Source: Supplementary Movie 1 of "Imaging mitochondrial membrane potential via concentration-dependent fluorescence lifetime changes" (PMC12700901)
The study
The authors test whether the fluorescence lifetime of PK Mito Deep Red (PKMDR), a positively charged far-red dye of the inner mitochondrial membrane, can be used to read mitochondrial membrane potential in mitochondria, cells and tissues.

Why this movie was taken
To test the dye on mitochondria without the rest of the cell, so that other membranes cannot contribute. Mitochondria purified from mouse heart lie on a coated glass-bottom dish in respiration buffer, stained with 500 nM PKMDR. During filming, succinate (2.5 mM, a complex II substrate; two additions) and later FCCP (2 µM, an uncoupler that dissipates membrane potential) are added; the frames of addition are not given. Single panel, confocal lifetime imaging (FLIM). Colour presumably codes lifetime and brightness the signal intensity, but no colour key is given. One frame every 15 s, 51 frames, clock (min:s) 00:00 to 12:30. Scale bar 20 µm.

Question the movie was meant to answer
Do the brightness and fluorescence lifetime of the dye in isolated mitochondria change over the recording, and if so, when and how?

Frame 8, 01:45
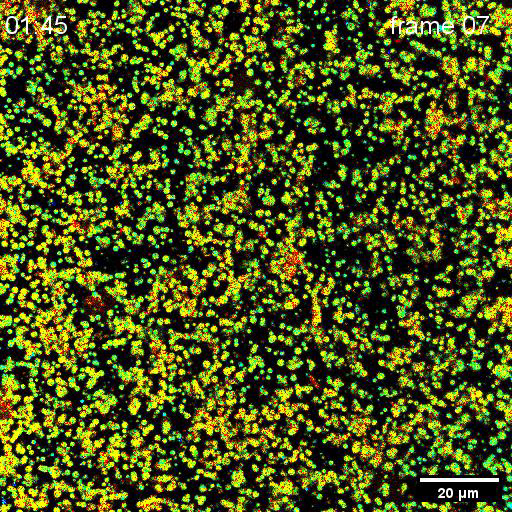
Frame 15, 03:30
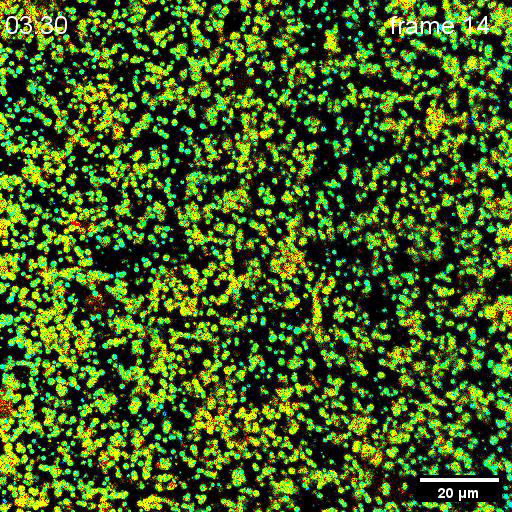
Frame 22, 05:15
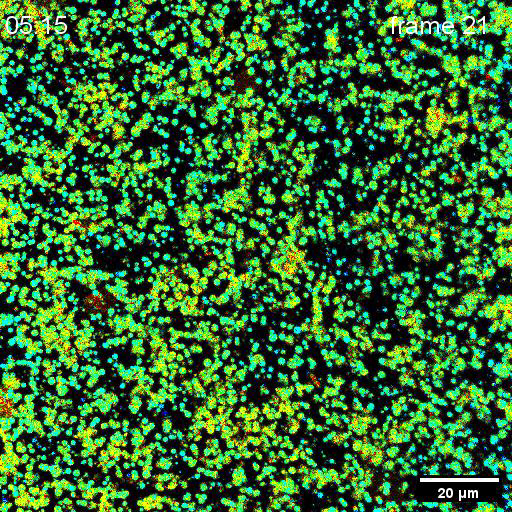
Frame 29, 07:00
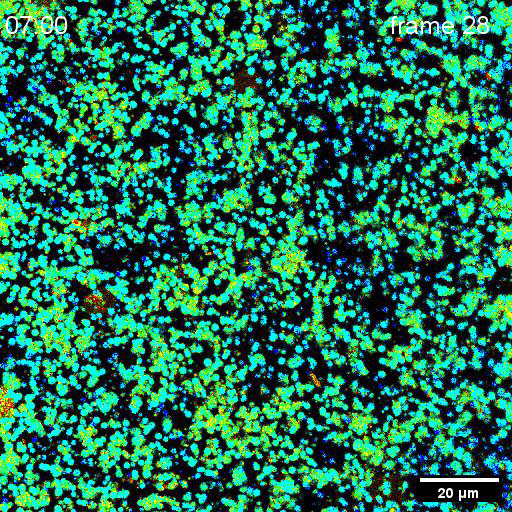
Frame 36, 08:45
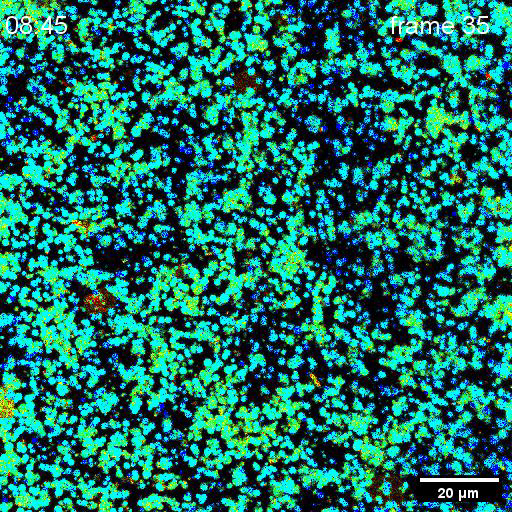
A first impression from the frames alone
Brightness and lifetime report two regimes: dye gain leads first, then lifetime moves with little further brightness. Seen: brightness starts to rise at about 00:30, lifetime follows from about 01:00, and brightness levels off near 02:30. From about 05:00 lifetime makes a second large excursion while displayed brightness of single organelles barely rises. A purely local response to potential would not obviously separate the two readouts in time. Known: crowded dyes often self-quench, so emission can saturate while lifetime keeps falling. Inference: the inner membrane may pass from a loading regime, read by brightness, to a crowding or membrane-environment regime, read by lifetime, so lifetime would keep reporting where intensity fails. Display saturation could mimic the brightness plateau.

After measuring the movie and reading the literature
Dye keeps brightening; flat look is display saturation
In isolated heart mitochondria the dye brightens one or two frames before its lifetime shortens, but the apparent second phase of lifetime change without brightening is mostly display saturation: all 19 nearly unsaturated organelles measured brightened again by more than a quarter.

The cause was not tested directly: this movie has no independent measure of dye content or potential over time, and there is one recording. What can be tested is whether brightness really stops rising while lifetime goes on changing.

It does not stop. From about 05:00 the picture looks flat because more of it reaches the display ceiling (16% of foreground pixels at frame 17, 27.5% at frame 36). In sparse organelles that hardly saturate, 19 of 19 brightened again by more than a quarter, pooled x1.52. The authors' intensity trace rises x1.54, and clipping such a rise at the display limit leaves at most about x1.25, near the x1.21 displayed.

The first half of the observation holds. Brightness leads colour in 64 of 64 blocks of the field, by a median of two frames, though the authors' plot shows a lead of at most one frame at onset. The plateau near 02:30 is also real: 18 of 19 nearly unsaturated organelles even dimmed before the second addition, and the plotted intensity dips slightly there. The two steps coincide with the two succinate additions marked in Fig. 2f.

My preferred reading is ordinary: succinate raises potential, the dye accumulates in two steps, and crowding quenches it progressively. Quenching costs photons, so brightness gains shrink while lifetime keeps falling, as in solution. Intensity divided by lifetime, a proxy for dye content, gives nearly one line across both phases (R2 0.993), with no lag beyond a frame.

Three results count against a simple version. The proxy contains lifetime, so the fit is partly circular. A phase-1 line on intensity alone fails in phase 2 by up to 0.098 ns, and solving the quenching line from intensity alone over-predicts late quenching. Intensity was collected to a '500 photons' setting, so it may not scale with emission, and dark trap quenching, known in bilayers (PMC11427787), would break the proxy. A curved relation is well supported; its exact form is not, and a modest environmental contribution remains open.

Small departures remain: the sag while lifetime shortens, and a post-FCCP lifetime below the start (1.235 against 1.31 ns) with far less dye signal. Focus, bleaching, low counts and redistribution cannot be separated in a rendered movie.

The other two movies have no addition and cannot test this. The paper already plots the time course and calls it concomitant. Self-quenching in membranes (PMC9986866) and in energised mitochondria (PMC4725245) is known. Little is left as new.

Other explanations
1. Two regimes, loading then crowding or membrane environment (first reader): about 10%. For: per equal relative brightening, lifetime falls about 11% and then 23%; the intensity-only line fails in phase 2. Against: one curved quenching relation predicts this too; the reader's refuting condition, raw intensity still rising, is met in direction (x1.54; 19 of 19), although not in strict proportion to lifetime.
2. Display saturation explains everything: rejected as the whole, accepted for the flat look of phase 2. It does not make the first plateau (18 of 19 sag; Fig. 2f).
3. One quenching curve plus slow redistribution or a changing mixture of organelles: about 15%. For: systematic residuals, +0.015 ns early and -0.019 ns at 210 s; sag while lifetime shortens. Against: residuals are near eye-digitisation error.
4. Focus change or bleaching behind the sag: possible, not separable; autocorrelation changes without a step. Neither alone predicts shorter lifetime.
5. Hue or fit bias at low counts behind the early lead: plausible; lead is shorter in Fig. 2f.

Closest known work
PMC12700901 (source; opened passages and figures): same data and mechanism, time course plotted. Left over: only the untreated details of timing.
PMC9986866 (opened, passages): Texas Red lipid in bilayers; crowding shortens lifetime and intensity stops tracking concentration. Same photophysics, no mitochondria or potential.
PMC11427787 (opened, passages): FLIM of concentration quenching in bilayers; in its model part of the quenching is by nonfluorescent traps, so intensity can fall without lifetime. That limits the intensity/lifetime proxy used here.
PMC4725245 (opened, passages): TMRM and safranin self-quench on accumulation in isolated mitochondria given substrates incl. succinate; no lifetime.

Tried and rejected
Whole-field brightness as counts: compressed by clipping. Never-saturated pixels: second rise also seen (0.955 -> 1.506), but selecting on a low maximum is biased and their first plateau is weak (peak 1.07). The 19 organelles are also chosen for low saturation, which biases against growth, not for it. Organelles under 1% saturation: only 3, hue unusable. Curved law t0/(1+(N/k)^2): R2 0.985, worse than a line. Intensity-only line and intensity-only inversion: both fail in late phase 2. Lagging intensity alone by 22 s improves its fit slightly (rms 0.0184 -> 0.0144 ns), still worse than unlagged intensity/lifetime (0.0095). Movies 2 and 3: no addition.

